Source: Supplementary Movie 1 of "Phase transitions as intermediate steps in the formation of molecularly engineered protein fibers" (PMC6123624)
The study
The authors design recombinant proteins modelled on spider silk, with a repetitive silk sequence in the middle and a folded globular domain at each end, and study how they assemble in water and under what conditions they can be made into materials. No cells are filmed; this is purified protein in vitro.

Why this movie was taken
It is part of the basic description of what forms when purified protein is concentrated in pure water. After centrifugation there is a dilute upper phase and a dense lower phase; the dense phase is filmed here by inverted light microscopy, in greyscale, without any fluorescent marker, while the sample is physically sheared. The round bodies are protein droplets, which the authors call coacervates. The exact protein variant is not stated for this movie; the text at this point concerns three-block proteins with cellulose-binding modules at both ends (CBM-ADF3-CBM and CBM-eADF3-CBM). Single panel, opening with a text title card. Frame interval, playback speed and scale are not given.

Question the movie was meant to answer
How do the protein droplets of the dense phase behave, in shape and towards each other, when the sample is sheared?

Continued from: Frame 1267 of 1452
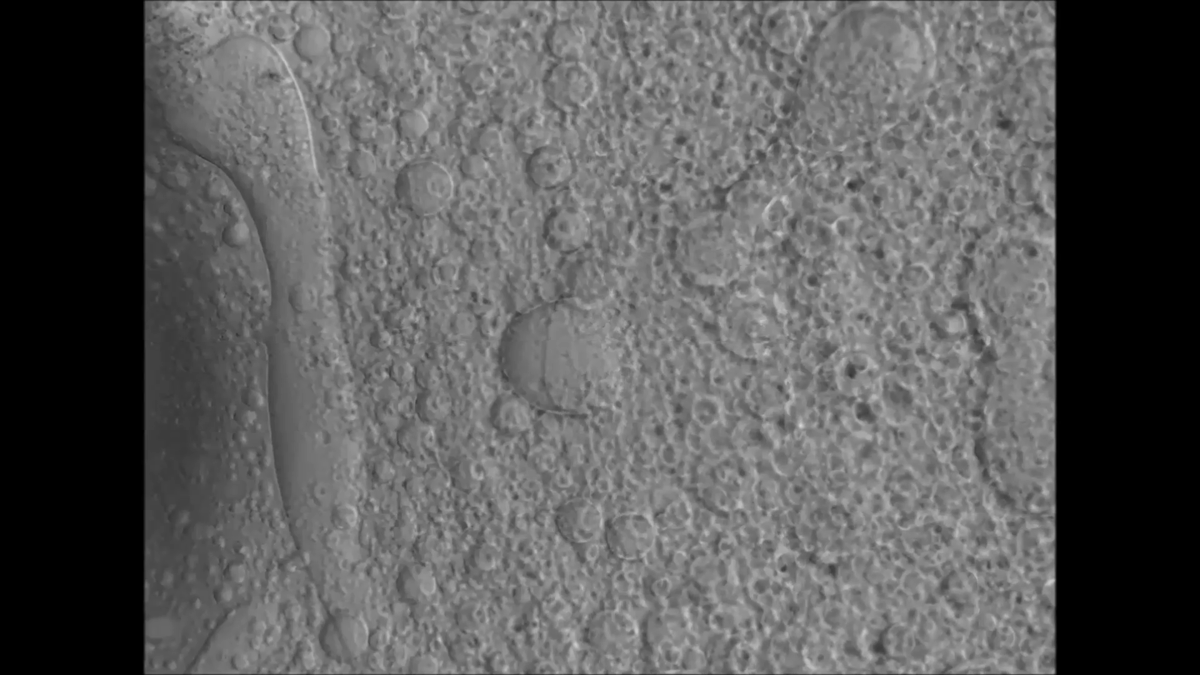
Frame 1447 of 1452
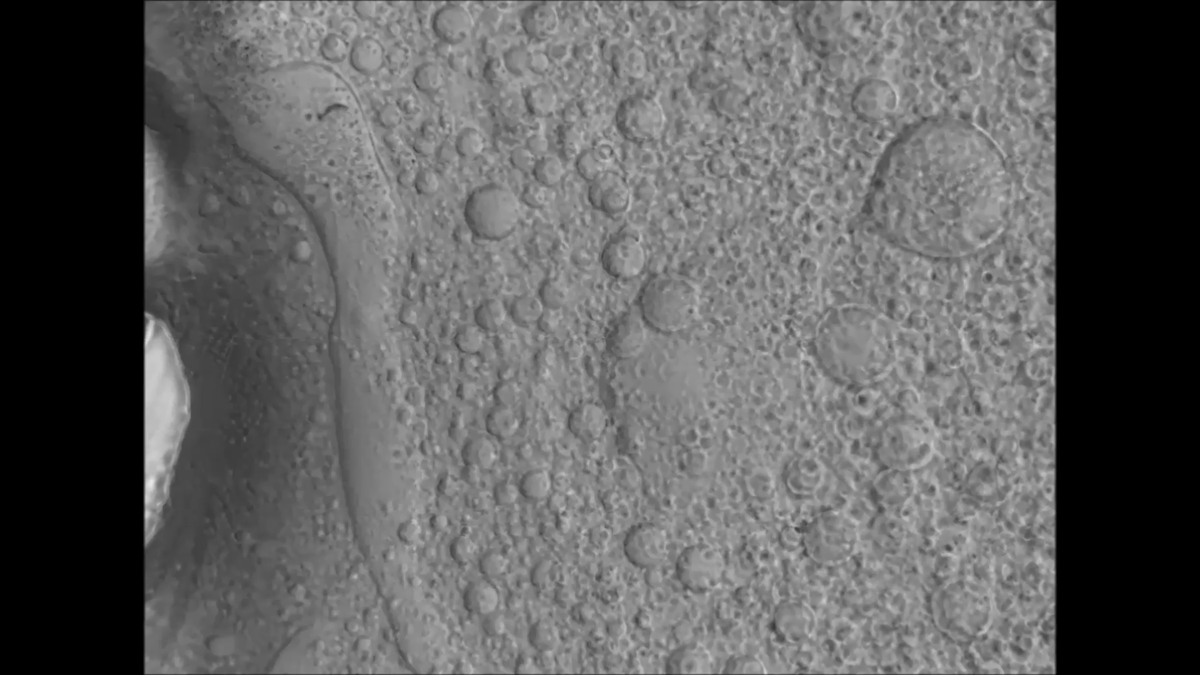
The large bulb at the upper right finishes most of its relaxation. It draws in its tapering tail over roughly the first half of the interval, passes through a flat-sided shape, and ends nearly round with only a small point where the tail was. At the other end of the tail, the bead fuses early with the round droplet beside it, through a pear shape, to give one larger round droplet. The thinning tail then parts from it, so the drawn-out protein is shared between two spheres. Like the earlier teardrop, this is viscous liquid pulled back by interfacial tension.

The long body at the left stays bent while drifting with its neighbours, so it recovers far more slowly than they do. It is also still taking in protein: a round droplet at its lower end loses its boundary and becomes part of the tip, and a small droplet lying over it fades late, probably by fusion. Joining with neighbours keeps rebuilding its length, so its shape is not a clean test of recovery. Spreading on glass or contact with the bright, unidentified object entering beside it could hold it too. The central rounded droplet loses its right-hand edge, through a focus shift or spreading, which is not break-up.

Agitated protein thus stretches and recovers, but not uniformly.

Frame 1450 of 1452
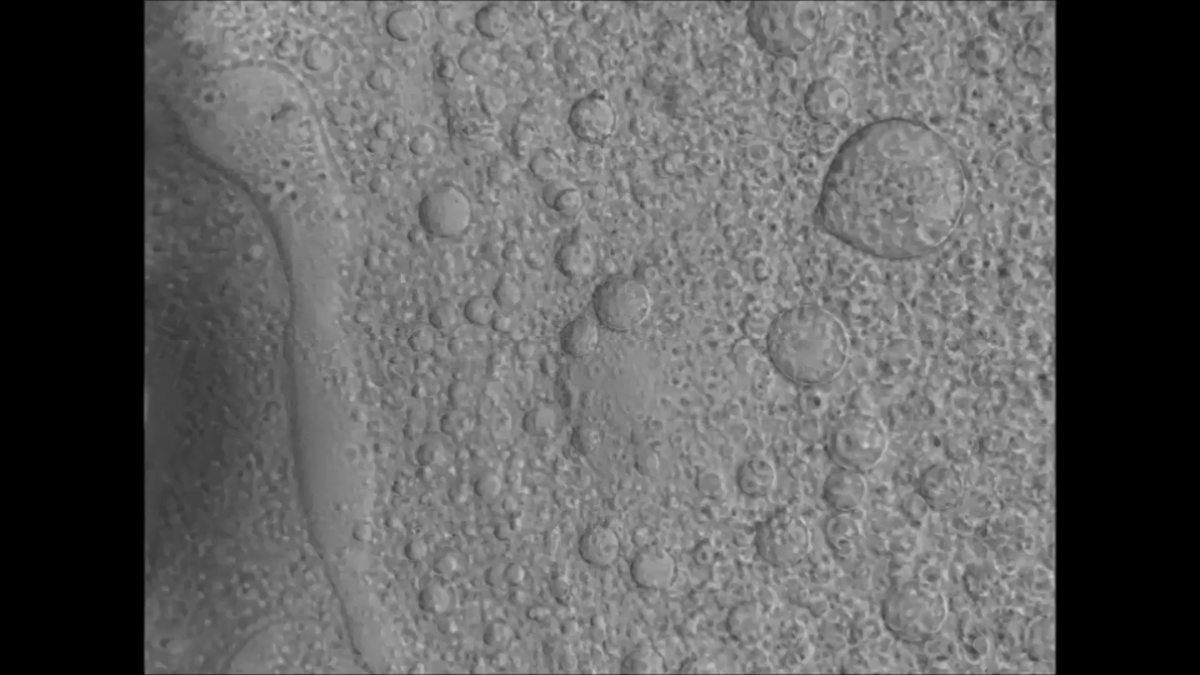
The protein itself barely changes in these three frames. The bulb, the isolated round droplets and the long body all move sideways by nearly the same distance and keep their spacing, whatever their size. Shear flow should carry them at different speeds at different depths, so the stage or the whole sample probably moved. This shift therefore adds no test of deformation.

The bulb keeps its small point, so the last excess surface is disappearing slowly, or something still holds that spot. The long body also keeps its bend and smooth edge. The bright object beside it leaves the field, as the shared shift would predict, and had lain across a gap filled with small droplets. Direct contact, which I suggested earlier, therefore probably does not hold the body; large size, confinement or spreading on glass remain possible.

Fine droplets sharpen or fade together, as a focus change would produce, so I count no fusions. Full recovery of the long body is not shown.

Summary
Purified silk-like protein separates from water into droplets, probably held by many weak, reversible contacts between chains. For CBM-eADF3-CBM, earlier work points to weak pairing of the terminal modules and weak sticker contacts in the middle [PMC9364312]. Interfacial tension keeps the droplets round, viscosity slows their flow, and shear stretches them. Real time is unknown, so I give frame numbers.

In the first clip (frames 91–418), droplets coalesce throughout, with at least twenty fusions by 274. Two large ones open at about 205 and are round by about 241. Another pair opens by 337 and is nearly round by 358. Large droplets creep and repeatedly take up small ones (109, 274, 325, 334, 379, 406). Some touching pairs stay separate.

In a second clip (from 469), droplets are tilted, tapered ovals and a long thread is already present. It necks and breaks by about 643; by 751 its trailing piece carries an attached bead.

In a third, crowded clip (from 802), a needle probably crosses around 892–901, hiding the protein's response. Smooth threads are visible by about 910. One becomes a teardrop and is nearly round by 1267. The central thread breaks into a bulb and rounded droplets (1084–1318), and the bulb nearly rounds by 1447. At the left, two long bodies probably join (1108–1186) and stay elongated to the end.

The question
The movie answers the question partly. Towards each other, droplets behave as coalescing liquids: partners join, share one outline and round up, often and at every size, though some contacts last without fusion. In shape, they stretch, neck and break (469–751), and drawn-out protein recovers towards a sphere (910–1447). This supports a viscous liquid rather than a rigid solid.

The limits are that in the first clip nothing reports the flow, so sliding under gravity could also bring droplets together; the stretching and the recovery come from different clips; and the needle's drawing of threads is hidden (892–901). No completed satellite droplet is clear in the second clip. Without scale, timing or shear rate, viscosity and interfacial tension cannot be calculated.

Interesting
Droplets can wait long in contact, then open within about three frames (319–391). A draining water film, or a protein-rich skin, may control when fusion starts more than internal viscosity does. I am fairly sure of the delay, less of its cause, since some pairs may lie at different depths. Pushing droplets together with optical tweezers, while varying salt or terminal modules, would test it.

The broken thread keeps a long, fine tail with a bead (643–751). Entangled or linked chains might give the liquid elasticity, but pulling between glass surfaces could also explain it. Confidence is low. Extensional rheology, or the same test on coated glass, would help.

In the crowded sample, the long left-hand body recovers far more slowly than its neighbours. It probably forms by end-to-end joining and takes up more droplets (1345–1441), so fusion may outpace rounding; wetting of glass or partial gelling could add to this. Small rings within large outlines (802, 1450) may be trapped dilute phase or overlapping droplets. I am sure of the slow recovery only. Confocal imaging of labelled protein, with photobleaching recovery, could distinguish these.

